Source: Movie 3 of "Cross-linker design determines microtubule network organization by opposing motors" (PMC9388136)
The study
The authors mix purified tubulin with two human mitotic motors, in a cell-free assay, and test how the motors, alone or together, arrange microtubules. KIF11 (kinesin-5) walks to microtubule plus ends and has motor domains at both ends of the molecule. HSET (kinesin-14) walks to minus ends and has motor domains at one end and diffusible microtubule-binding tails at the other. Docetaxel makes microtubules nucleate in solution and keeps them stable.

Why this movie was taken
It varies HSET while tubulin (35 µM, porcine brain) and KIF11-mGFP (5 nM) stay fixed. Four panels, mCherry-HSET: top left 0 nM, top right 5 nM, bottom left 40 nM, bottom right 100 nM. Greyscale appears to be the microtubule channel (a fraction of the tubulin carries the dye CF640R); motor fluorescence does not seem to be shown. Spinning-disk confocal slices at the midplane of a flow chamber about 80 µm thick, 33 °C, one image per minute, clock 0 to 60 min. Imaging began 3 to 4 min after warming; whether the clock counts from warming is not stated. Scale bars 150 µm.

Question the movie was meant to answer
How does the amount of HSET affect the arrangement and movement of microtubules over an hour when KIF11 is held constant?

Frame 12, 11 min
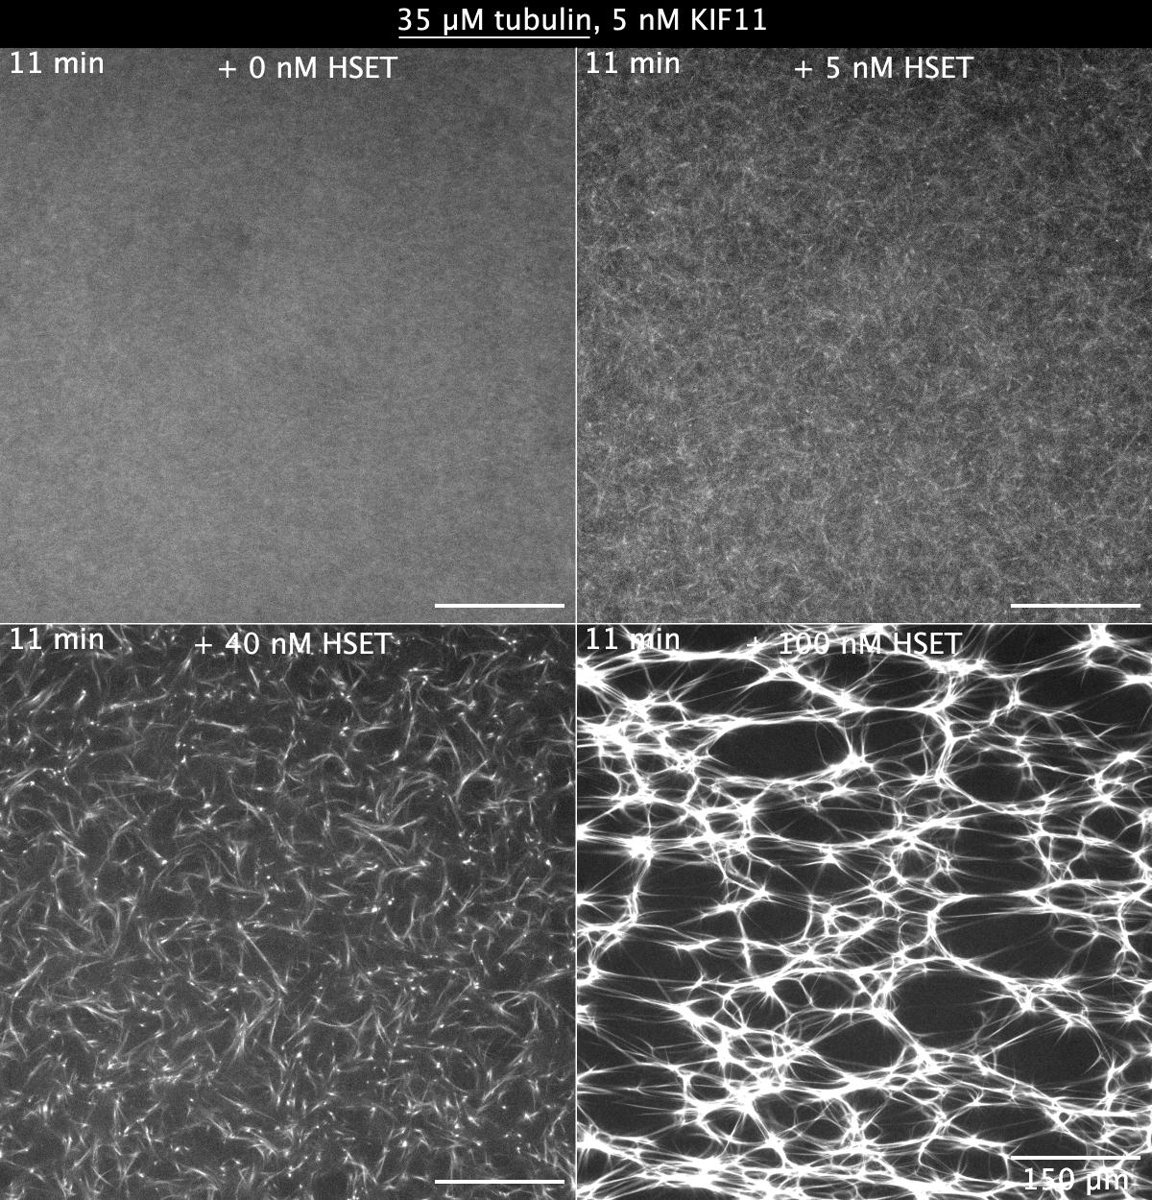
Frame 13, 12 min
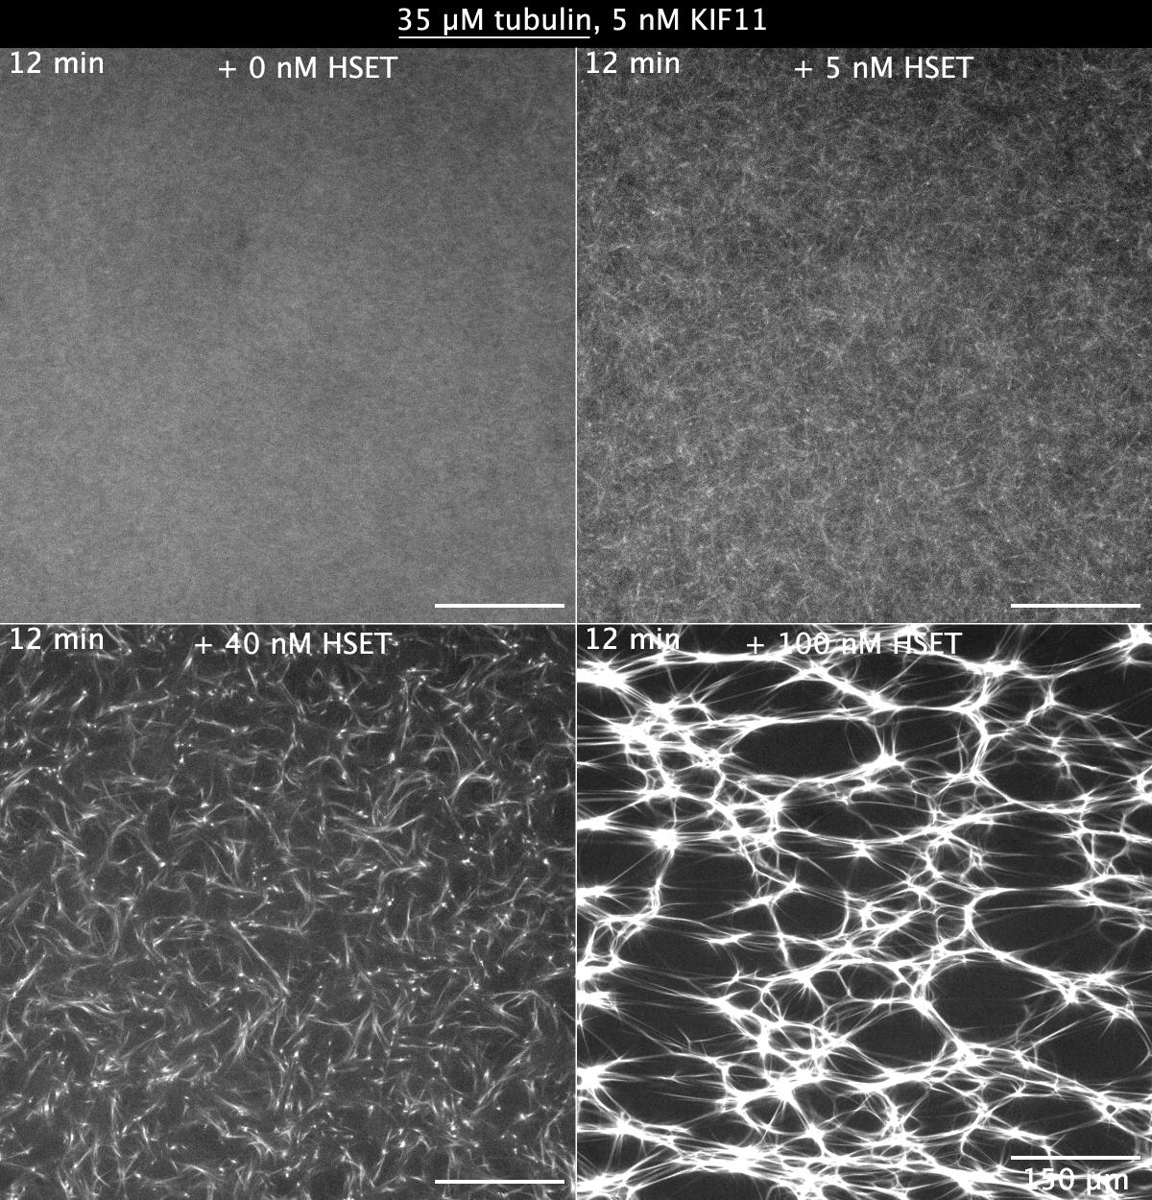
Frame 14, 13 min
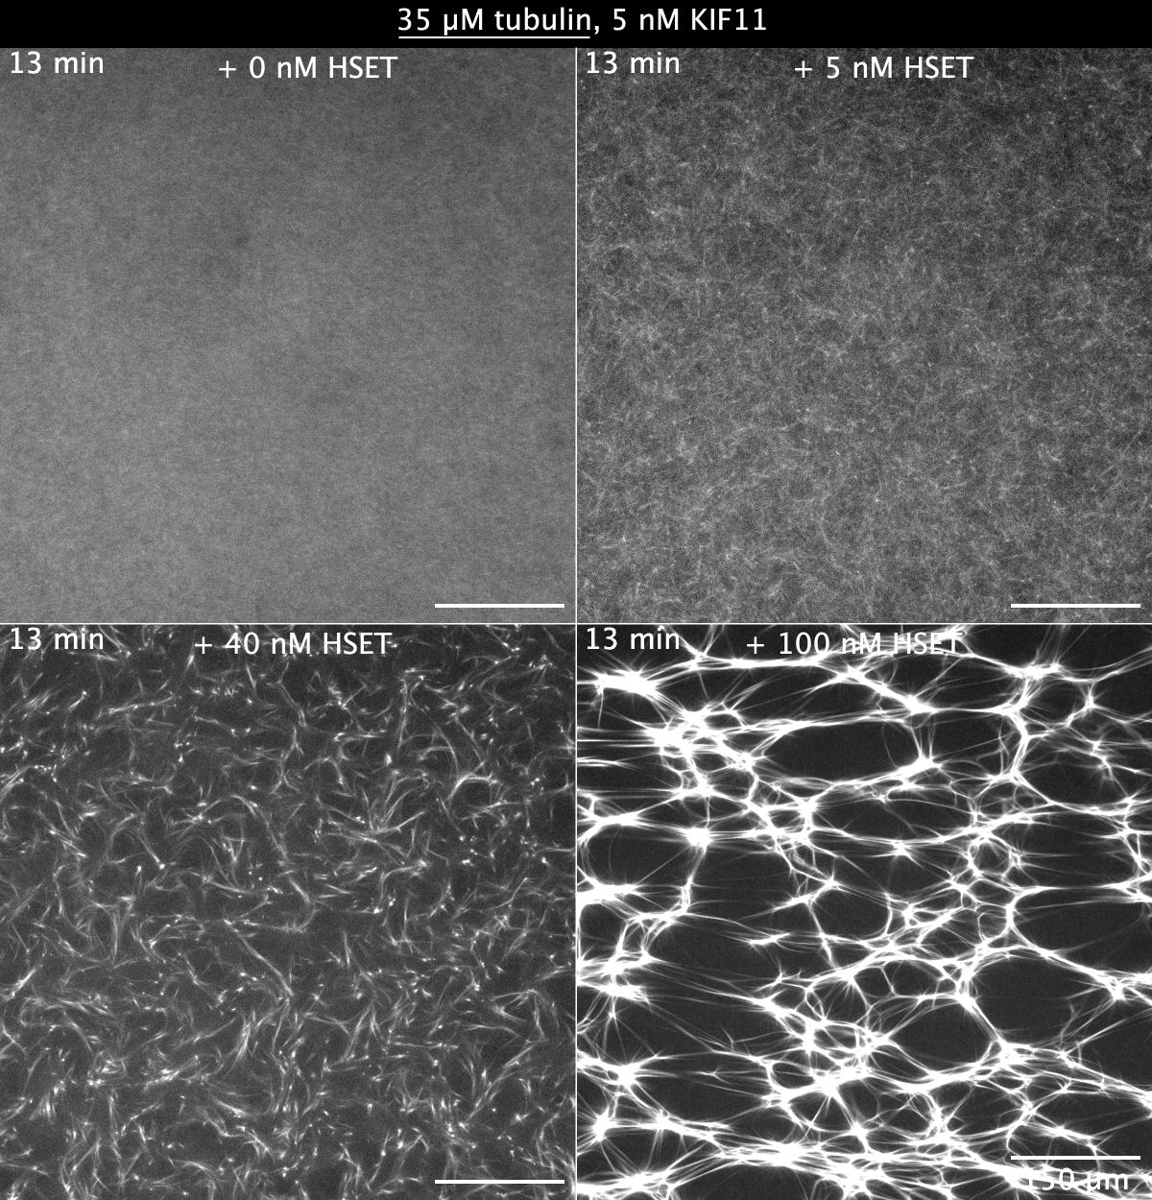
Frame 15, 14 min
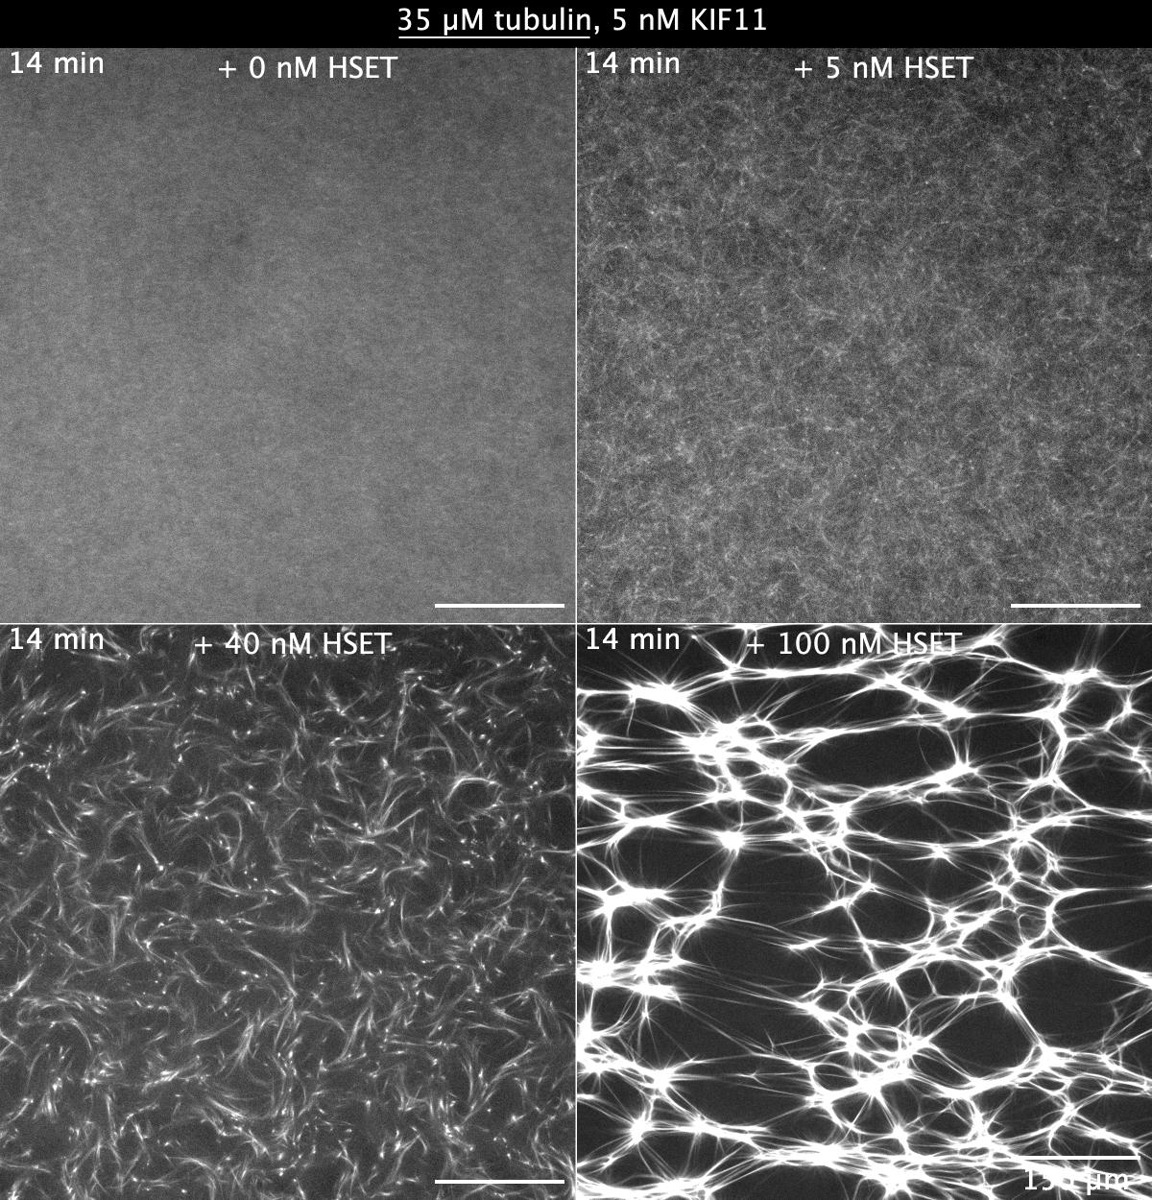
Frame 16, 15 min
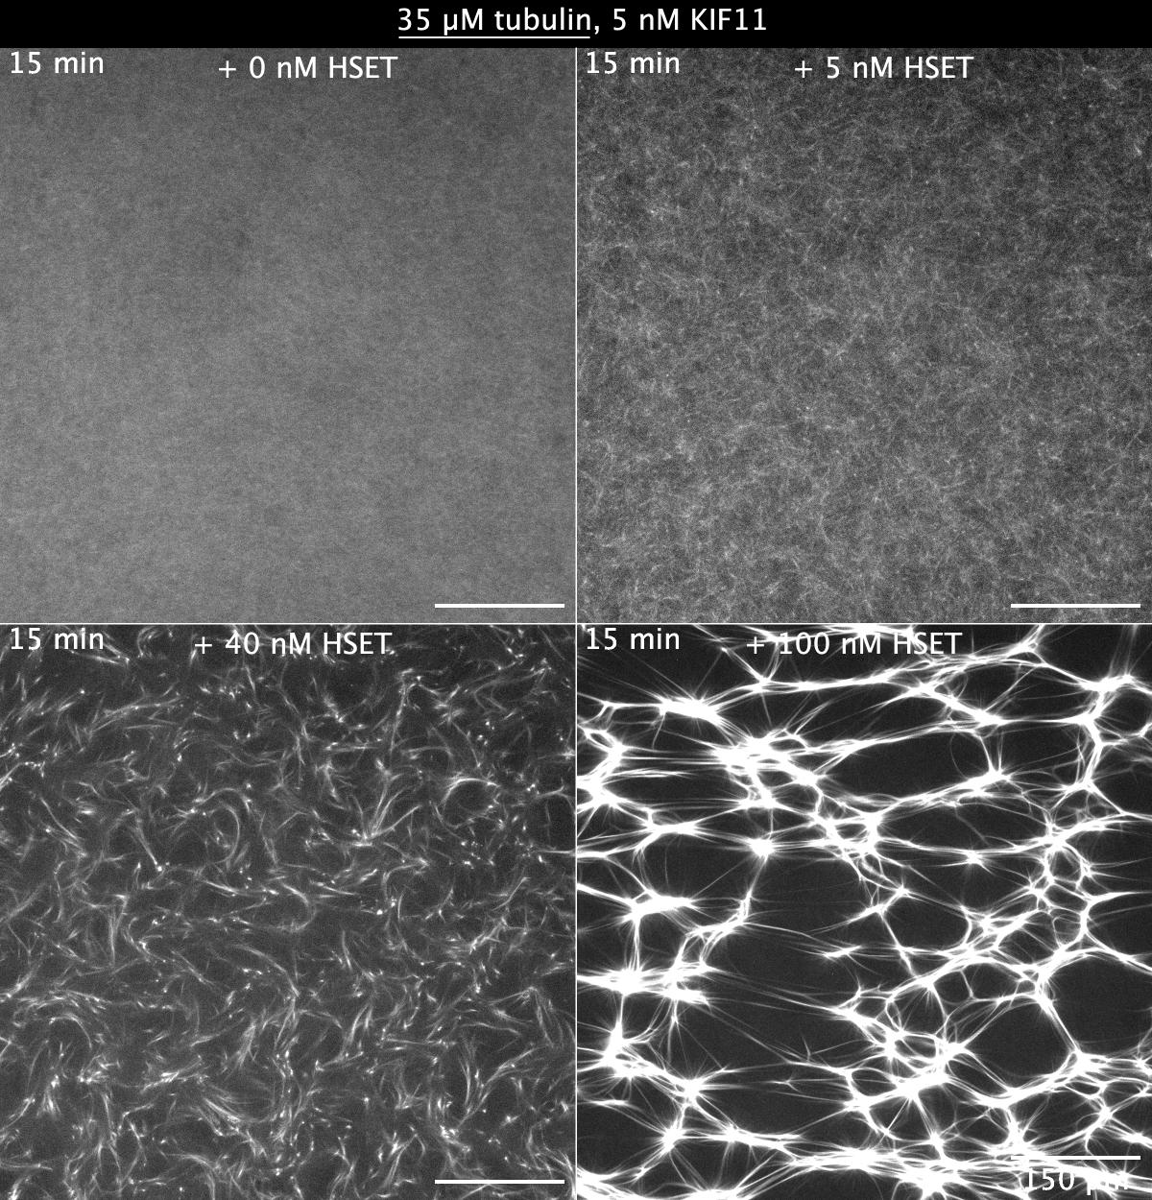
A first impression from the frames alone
Asters emerge by fragmentation of a connected, stretched web rather than by assembly from separate foci. Seen: a continuous web with triangular junctions persists at 10-20 min, links thin and disappear from about 22 min, and the remaining junctions become star-shaped nodes by 37-60 min. Common descriptions have asters forming locally and then connecting or coalescing into a contracting network; here the order is the reverse. Inference: minus-end focusing at junctions keeps drawing microtubules out of the links until they part, so the web's early mesh geometry would set final aster spacing.

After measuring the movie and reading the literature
A microtubule web partly separates into stars
In one recording with a lot of the motor HSET and a little KIF11, scattered microtubule pieces joined into one web that later lost much of its bright connection and left star-shaped clusters, some still bridged; the paper reports bundles turning into asters, and what breaks the bridges is untested.

What is missing comes first. Tracing final asters to ancestor junctions failed its own control. Polarity, motor signal over time and depth are not in this movie, there is no replicate, and I did not measure bridge sharpness. Cause is therefore untested, and the description holds for one field at 100 nM HSET.

Seen: bright connectivity rises and then falls. At 5 of 6 fixed or background-relative thresholds the largest piece drops to 0.19-0.29 of bright area by 60 minutes, after peaks of 0.83-1.00. At the loosest relative threshold 0.88 stays joined, the time of the fall shifts from about 27 to 42 minutes with threshold, and percentile thresholds give no clean rise and fall. Only 4 of 14 measured links were lost. So the web partly separates; full fragmentation is not shown.

Two corrections to the first reader. The web is itself assembled: at 0 to 3 minutes there are about 250 separate pieces, none above 4% of bright area at threshold 110, which join within minutes. And by eye, junctions already throw fans of rays into the holes while bridges persist. A star detector at one scale plateaus at 18 to 23 minutes, but at a smaller scale it is already high at 3 minutes, and it fires on plain web junctions in Movie 4, so it does not prove polarity sorting.

The most likely account, at about even odds, is HSET gathering minus ends at junctions with some bridges emptying into nodes. HSET marks contractile centres at 60 minutes (Fig. 4A), and 3 of 4 lost links were dimmest in the middle. Loss from the focal plane is a serious rival: some asters have dark centres and Movie 4 defocuses. Tearing is less likely, as all 4 losses came after the fast flow had ended. That early mesh geometry sets aster spacing has no support; branch clusters fall from 541 to 100.

It is not repeated elsewhere: 0 of 3 other movies. Movie 1a measured as merging, and the Movie 4 web never passes 0.29.

The source paper states for this panel that bundles 'eventually reformed into aster-like structures'. Rupture into separate bodies is known for kinesin-4 (PMC9835929) and tearing of aster networks in frog extract (PMC4764591). What is left is a one-field connectivity measurement. Whether 5 nM KIF11 turns HSET-alone collapse (Fig. 1C) into separate asters is a lead only.

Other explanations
(1) Bridges leave the focal plane as asters move in z, about 25% as main cause. For: dark-centred asters, clear defocus in the Movie 4 40 nM panel, HSET-only asters become centred in z. Against, by eye only: stub ends look sharp beside lost bridges. Not tested. (2) Mechanical tearing under contraction, about 15%. For: fast early flow; lost links 1.04-1.36 times longer. Against: all 4 lost links went at 25-59 min, after flow had dropped to about 5 um/min or less, and no snap-back was seen. (3) Bleaching, saturation or thresholding, about 10%. For: result varies with threshold, and percentile thresholds give no clean rise and fall. Against: 0 nM panel dims only about 12%, and piece counts rise after 24 min at all three percentile thresholds.

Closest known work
Nearest: PMC9388136 (source, opened): same sample, bundles then aster-like structures. Left as new: only the measured rise and fall of connectivity in one field. PMC9835929 (opened, passages): a kinesin-4 network at high tubulin is ruptured by active stress ('self-tearing') into separate condensates; different motor, and condensates rather than asters. PMC4764591 (opened, passages): in frog extract asters assemble into a contracting network that sometimes tears; matches the joining phase, tears are network-scale. PMC6198040 (opened, passages): KIF11 networks bundle, polarity-sort and contract, then foci dissolve and the network disengages; asters are not the endpoint there. PMC3388086 (opened, passages): actin-myosin analogy only. PMC6037785 and PMC10014072 (opened, passages): HSET or light-driven asters; no web breakage in the passages read.

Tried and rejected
Ancestry by optical flow: warping was good frame to frame, but 74-81% star-like ancestors at 18-20 min came from snapping to star maxima; random points snapped alike scored 70-71%, unsnapped tracks 12-16% against 7%. Discarded; the count of asters in view at early times and the link end points rest on the same tracks. Arm counts: 5.6 against 4.8 for random bright points at 20 min. Star detector: fires on Movie 4 web junctions and finds only 1 aster in Movie 1a at 60 min where several are visible, so it does not transfer. My earlier wording that most bridges fade, and that Movie 1a repeats the pattern, is withdrawn on the counts (4 of 14 links; merging in Movie 1a). No further test could be run: the call limit was reached.

